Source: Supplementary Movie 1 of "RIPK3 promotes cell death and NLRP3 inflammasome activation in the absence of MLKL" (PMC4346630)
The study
The authors use mouse macrophages and mice lacking particular genes to ask how IAP proteins, the kinase RIPK3 and the protease caspase-8 affect cell death and inflammatory signalling after stimulation with the bacterial product LPS.

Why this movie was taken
It compares bone marrow-derived macrophages of three genotypes under three treatments. Layout is 3 x 3. Rows, top to bottom: wild type (WT), Ripk3-/-, Ripk3-/- Caspase-8-/-. Columns, left to right: LPS; LPS + Cp.A (a Smac-mimetic compound that antagonises cIAP1/2 and XIAP); LPS + QVD (Q-VD-OPh, a caspase inhibitor) + Cp.A. Green is CellTracker Green, loaded into the cells beforehand; red is propidium iodide (PI), a dye taken up by cells whose plasma membrane is no longer intact. Widefield time lapse, 10x objective, one image every 30 min; the printed clock runs from 60 to 870 min (its zero point is not stated; the caption says imaging began 4 h after priming). No scale bar.

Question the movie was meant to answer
Does PI uptake differ over time between genotypes and treatments, and if so, how and when?

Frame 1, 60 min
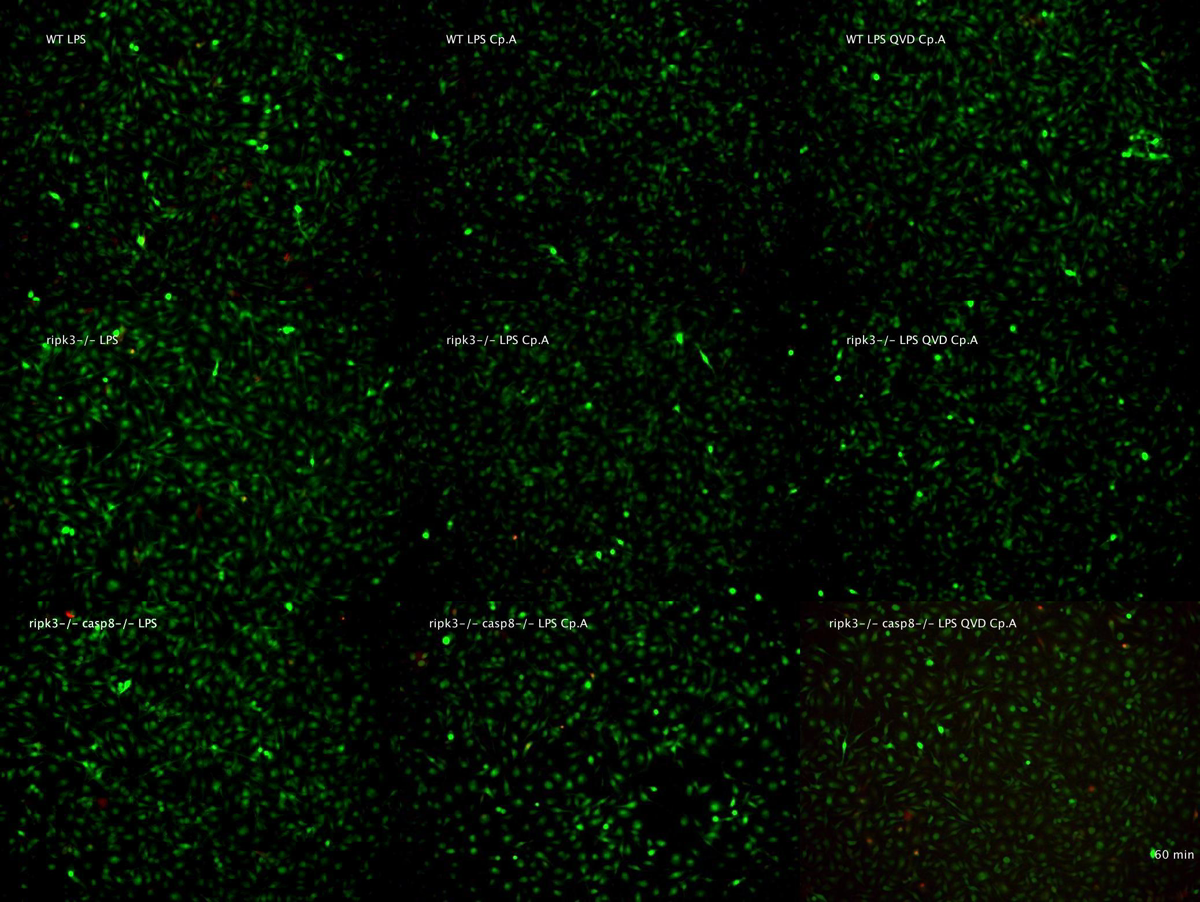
These bone marrow-derived macrophages are adherent innate immune cells that sense LPS through TLR4, which signals via MyD88 and TRIF to switch on inflammatory genes, including TNF. From other work, cIAP1/2 normally keep the kinase RIPK1 in a pro-survival state downstream of TNF and TLR signalling, while XIAP restrains caspases and, in macrophages, RIPK3-dependent death. Antagonising them with Cp.A should free two routes to death: caspase-8-driven apoptosis, and necroptosis, in which RIPK3 phosphorylates MLKL and MLKL breaches the plasma membrane. Caspase-8 also restrains RIPK3, so QVD should block the first route and favour the second. Ripk3 loss removes necroptosis, and the double knockout removes both. PI reports membrane rupture by either route, including late rupture after apoptosis, so genotype and inhibitor must tell them apart.

At this point nearly all macrophages in all nine conditions are intact: they retain CellTracker, many are spread or spindle-shaped, and only scattered cells take up PI, including under LPS alone, probably background death from culture or handling. Neither Cp.A nor Cp.A with QVD has yet caused visible mass lysis. The diffuse PI-channel haze in the double-knockout QVD well is background, not death, and differing cell density and CellTracker brightness make each well its own best baseline.

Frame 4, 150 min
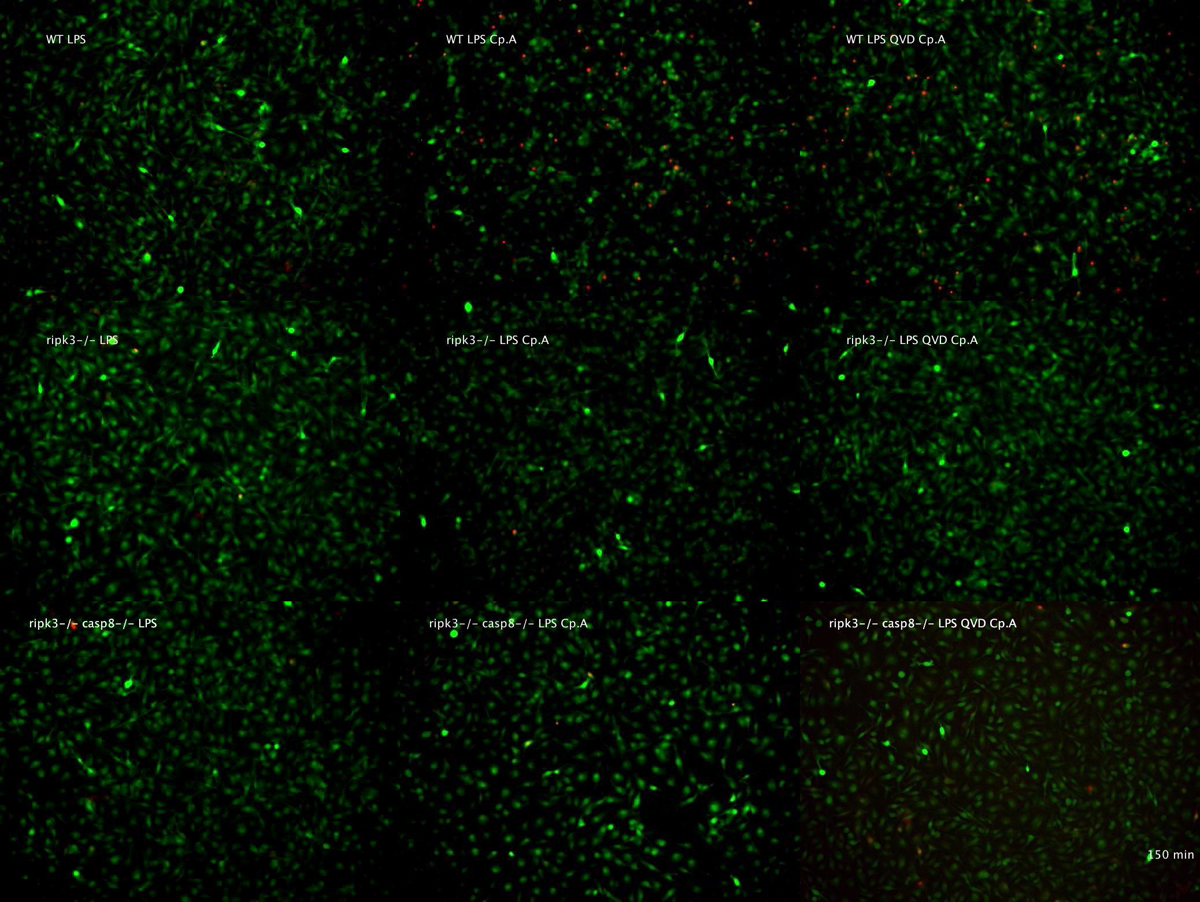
Wild-type macrophages have begun to lose membrane integrity wherever IAPs are antagonised, and this early lysis needs RIPK3. PI-positive cells are few at 60 min, then climb to about one cell in eight by 150 min in both WT Cp.A wells. They are scattered among intact neighbours, so individual cells probably cross the death threshold at different times. Most still hold much of their CellTracker, and only about a fifth have lost more than half, so PI reaches the nucleic acids before the dyed cytosol has emptied.

QVD neither prevents nor delays this, so caspase activity seems dispensable when it is inhibited, which fits RIPK3-MLKL necroptosis. Without QVD, caspases could still contribute: in other work, LPS plus Cp.A also activates caspase-8 and caspase-3 in wild-type macrophages (PMC11094093). The intact WT cells show no clear change of shape that would identify the route.

Ripk3-/- and double-knockout macrophages stay near their own baselines, as do WT cells given LPS alone. Ripk3-/- cells on Cp.A could still be in early apoptosis, which PI would miss while membranes hold.

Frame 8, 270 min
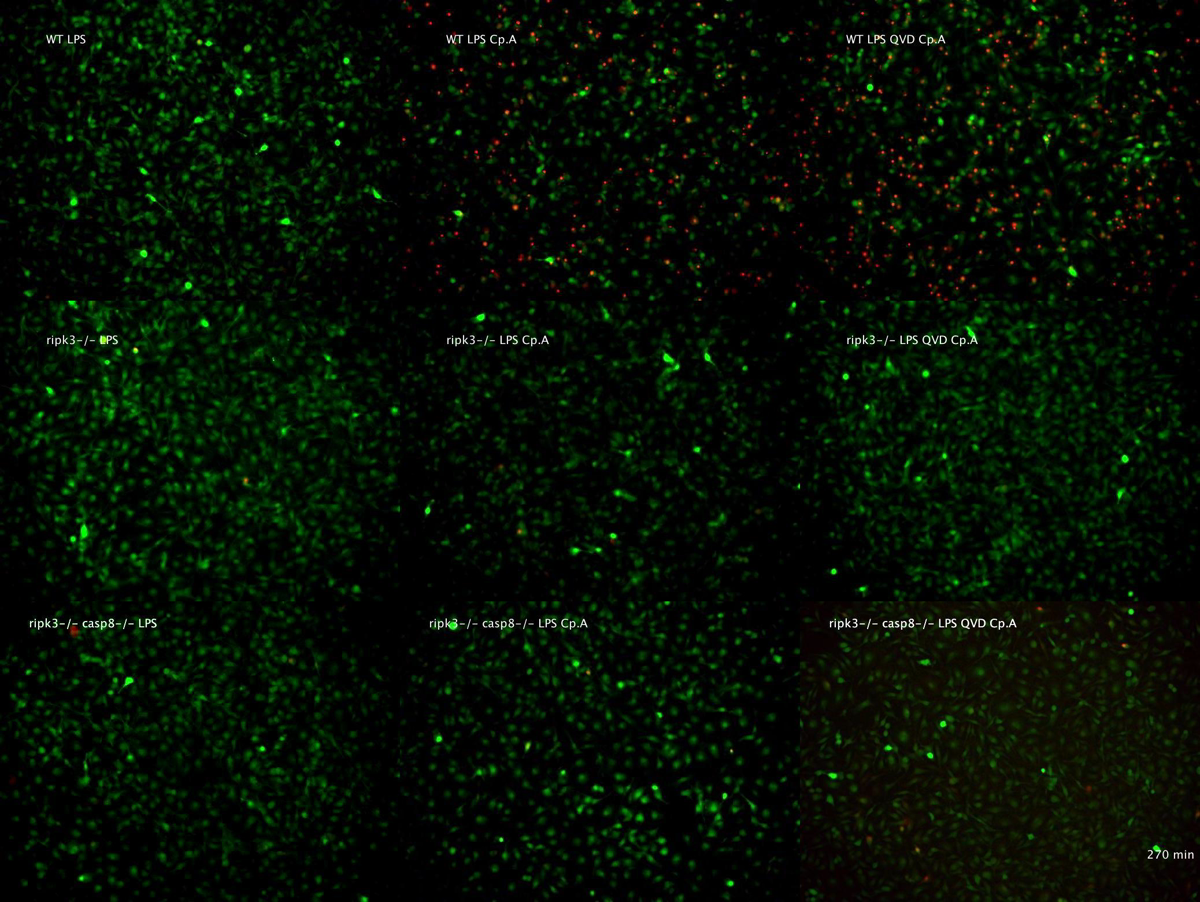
Necroptotic-type lysis is now spreading through the wild-type macrophages lacking IAP protection: PI-positive cells rise steadily in both WT Cp.A wells, while many neighbours remain intact. This staggered loss probably reflects cell-to-cell differences in RIPK1-RIPK3 complex assembly and MLKL activation. TNF from LPS-activated cells could help recruit more, but no spreading front of death is visible.

By 270 min QVD-treated cells have moved ahead: about 46% are PI-positive, against about 37% on Cp.A alone, so the difference is in the fraction dying and not only in cell density. Active caspase-8 may therefore be restraining necroptosis here, probably by cleaving RIPK1. In other work, macrophages with cleavage-resistant RIPK1 are more sensitive to TLR4-driven necroptosis, whereas blocking RIPK3 cleavage has no such effect (PMC11094093). One well of each cannot exclude well-to-well variation.

Ripk3-/- and double-knockout macrophages stay near baseline, and WT cells on LPS alone keep CellTracker and change position, as living cells do. Two more hours without a PI rise in Ripk3-/- Cp.A cells strengthens the RIPK3 requirement for this early wave. Slower caspase-8-driven apoptosis remains possible, because membrane rupture can lag caspase activation by hours.

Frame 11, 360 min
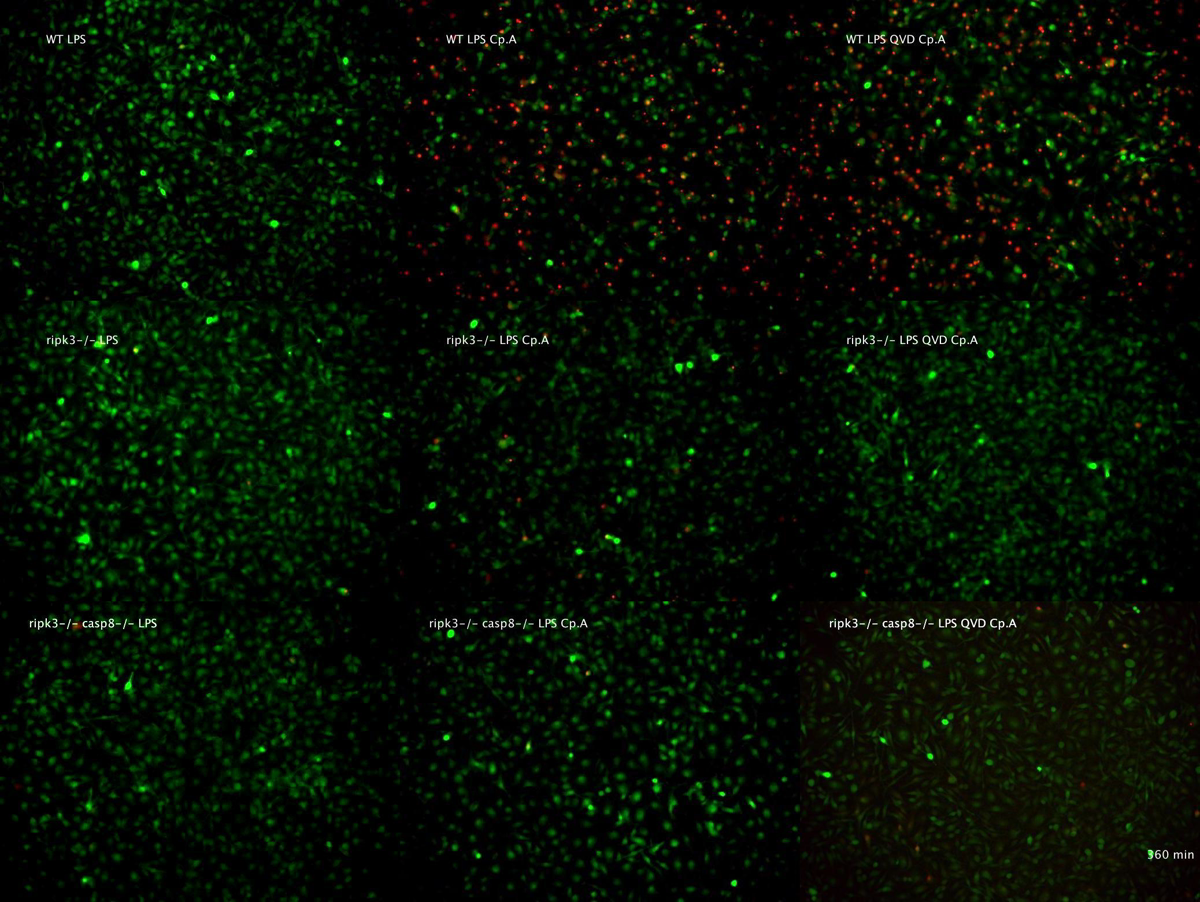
Wild-type macrophages without IAP protection keep lysing, and a second, slower death route may be starting in Ripk3-/- cells. In both WT Cp.A wells, PI-positive cells accumulate through 360 min, and fewer cells keep CellTracker without PI. Intact and ruptured cells still lie side by side, again without an advancing front. QVD-treated WT cells continue to die heavily, so this lysis still looks largely caspase-independent.

Ripk3-/- macrophages on Cp.A alone, flat until now, gain a few dim, scattered PI-positive cells over these 90 min. Necroptosis through RIPK3 is unavailable to them, so this is probably the first late membrane rupture after caspase-8-driven apoptosis. The number is small and could still be background death. However, Ripk3-/- cells given QVD show hardly any, and double-knockout cells on Cp.A stay near their baseline, as a caspase-8 route would predict. The LPS-only wells remain intact, so LPS sensing alone is not lethal here.

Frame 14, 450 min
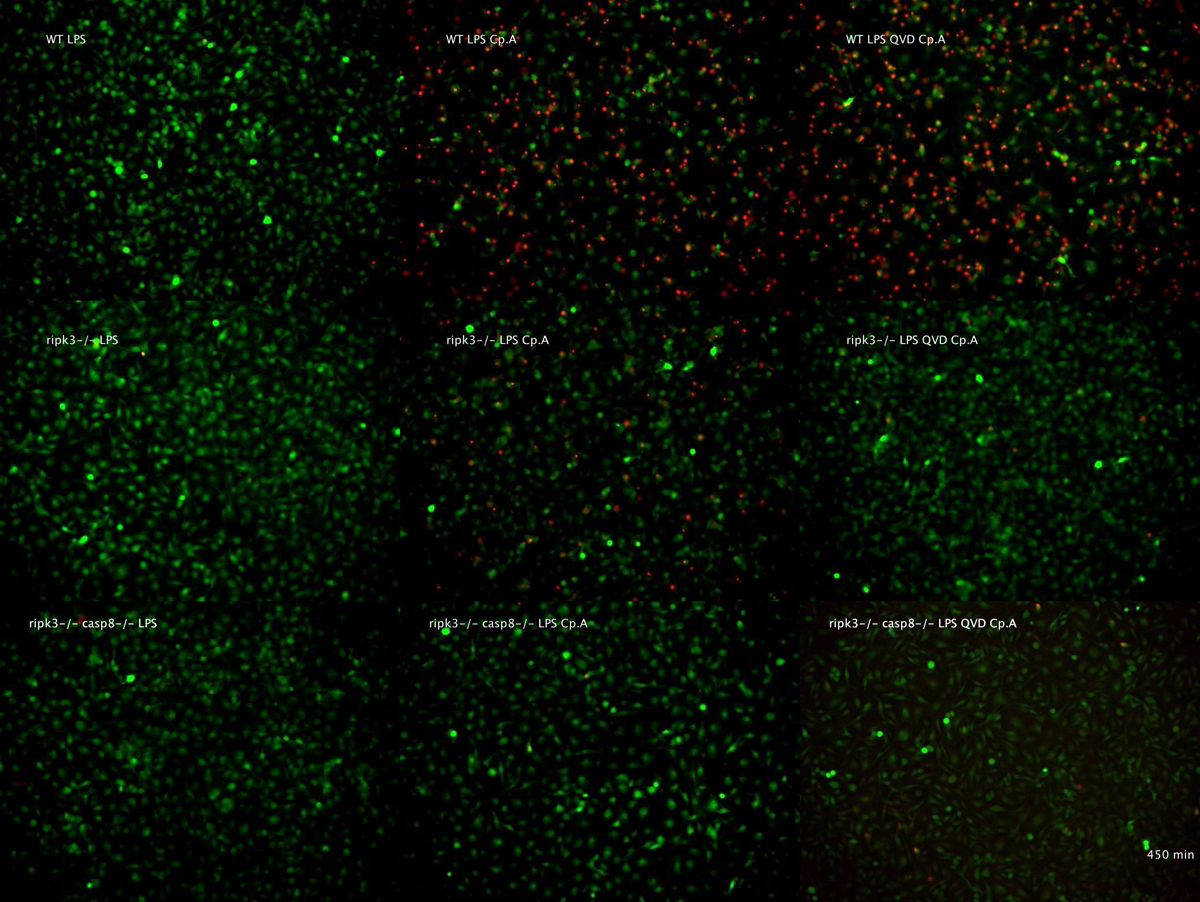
A slower, RIPK3-independent death is now clearer in Ripk3-/- macrophages on Cp.A alone: PI-positive cells rise from about 8% at 360 min to about 22% at 450 min and are scattered across the well, which makes background death a weaker explanation. Most of their neighbours still hold CellTracker without PI. The Ripk3-/- cells given QVD gain almost none, and double-knockout cells on Cp.A stay at baseline, so this death appears to need both caspase activity and caspase-8. That fits apoptosis followed by secondary membrane rupture, which would explain why PI appears here hours after the wild-type wave. Caspase-8 could also cause lysis through gasdermin D, as in macrophages with TAK1/IKK signalling blocked (PMC11224406). PI cannot show when the caspases fired.

Wild-type macrophages keep lysing, reaching about 57% PI-positive on Cp.A alone and 70% with QVD. Fewer cells are added than in the previous 90 min, but the share of intact cells that ruptures is unchanged, about one in six and one in four. The intact pool is therefore shrinking, with no sign yet that a resistant group is left. LPS-only macrophages of all genotypes stay intact.

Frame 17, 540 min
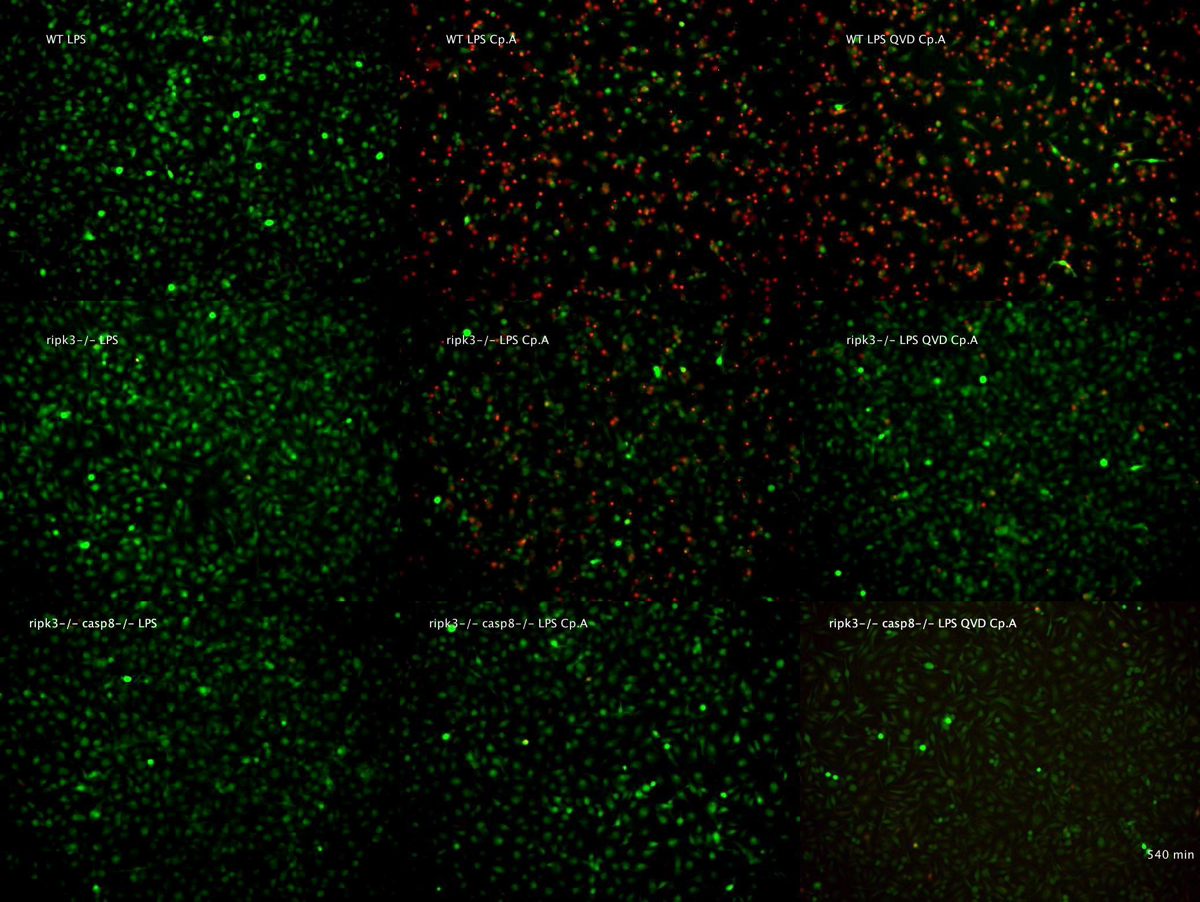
Ripk3-/- macrophages on Cp.A alone are dying in growing numbers, while the wild-type wave continues and still has cells left to kill. Their PI-positive share climbs from about 22% to 34% between 450 and 540 min, at stable staining strength, so the slower route is recruiting new cells. Many neighbours still exclude PI, though some may already be committed to apoptosis.

With QVD, PI-positive Ripk3-/- cells rise from about 3% to 7%, mostly more dimly stained, perhaps background death or incomplete caspase inhibition. Double-knockout macrophages on Cp.A still hold CellTracker and stay near baseline, which strengthens the case for caspase-8 over general Cp.A toxicity.

In wild-type cells, PI-positive nuclei now dominate both Cp.A wells, about two thirds of cells on Cp.A alone and four fifths with QVD, so blocking caspases still speeds this lysis if anything. A few spread or elongated cells persist with QVD, possibly low in RIPK3 or MLKL, or not macrophages at all. LPS-only wells remain intact and their cells keep moving.

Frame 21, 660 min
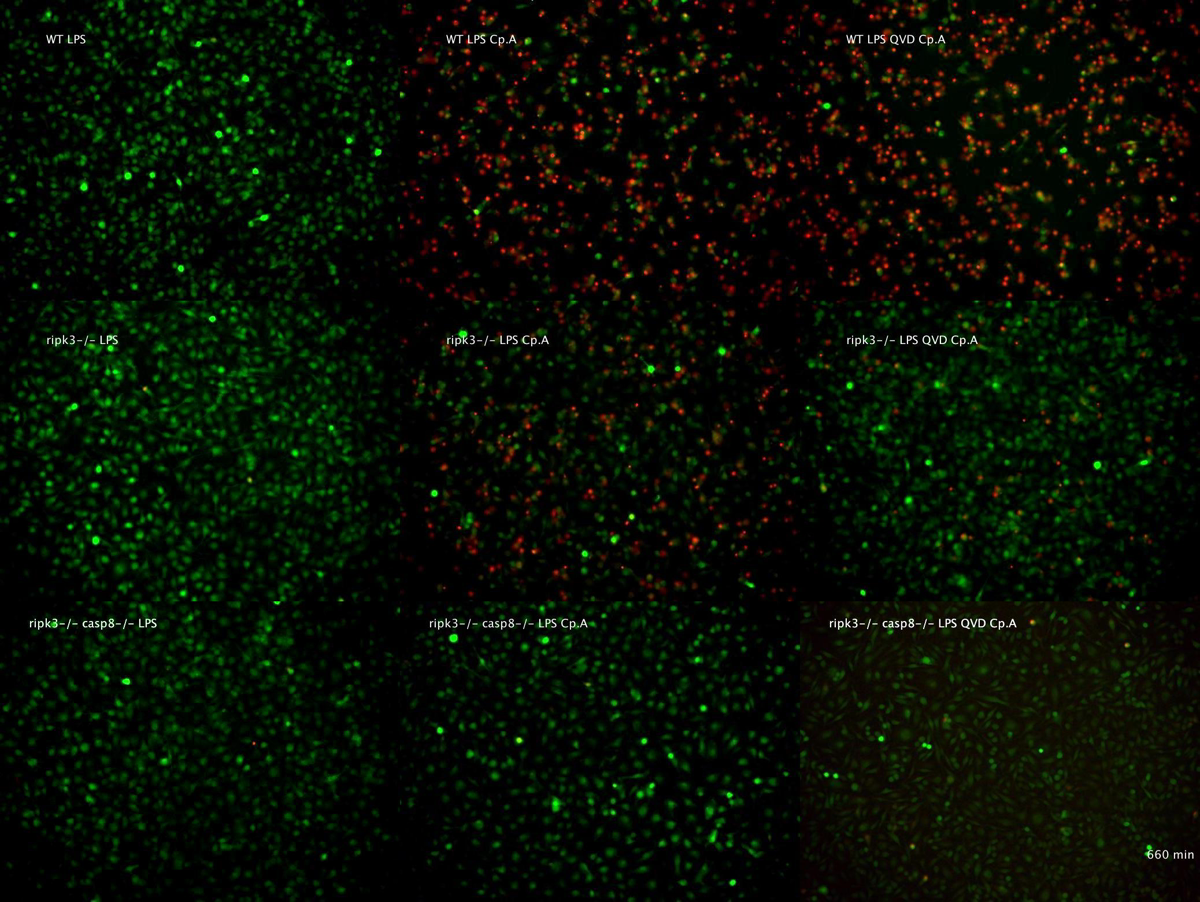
Wild-type macrophages without IAP protection are mostly lysed by 660 min, about nine in ten with QVD and nearly four in five on Cp.A alone, where a clear minority still holds CellTracker without PI. Corpses increasingly touch one another and gaps open between them in both wells. The total number of cells hardly falls and corpses become almost immobile, so the gaps probably come from cells rounding up and pulling in their edges, with little loss of dead cells. The bright elongated cells that persisted with QVD round up or disappear between about 570 and 630 min, so they were probably late to die or detach, not lastingly protected.

Ripk3-/- macrophages on Cp.A alone keep gaining PI-positive cells, to about 43%, in line with continuing rupture after apoptosis. Ripk3-/- cells given QVD now also gain scattered PI-positive cells, to about 15%, though most remain intact. Double-knockout cells stay near baseline on Cp.A and also on Cp.A with QVD, where new PI-positive nuclei would show through the haze. This late leak therefore probably needs caspase-8, with activity that QVD delays but does not fully block. LPS-only macrophages remain intact; wild-type and Ripk3-/- cells stay fully motile, while the double knockouts have slowed and rounded.

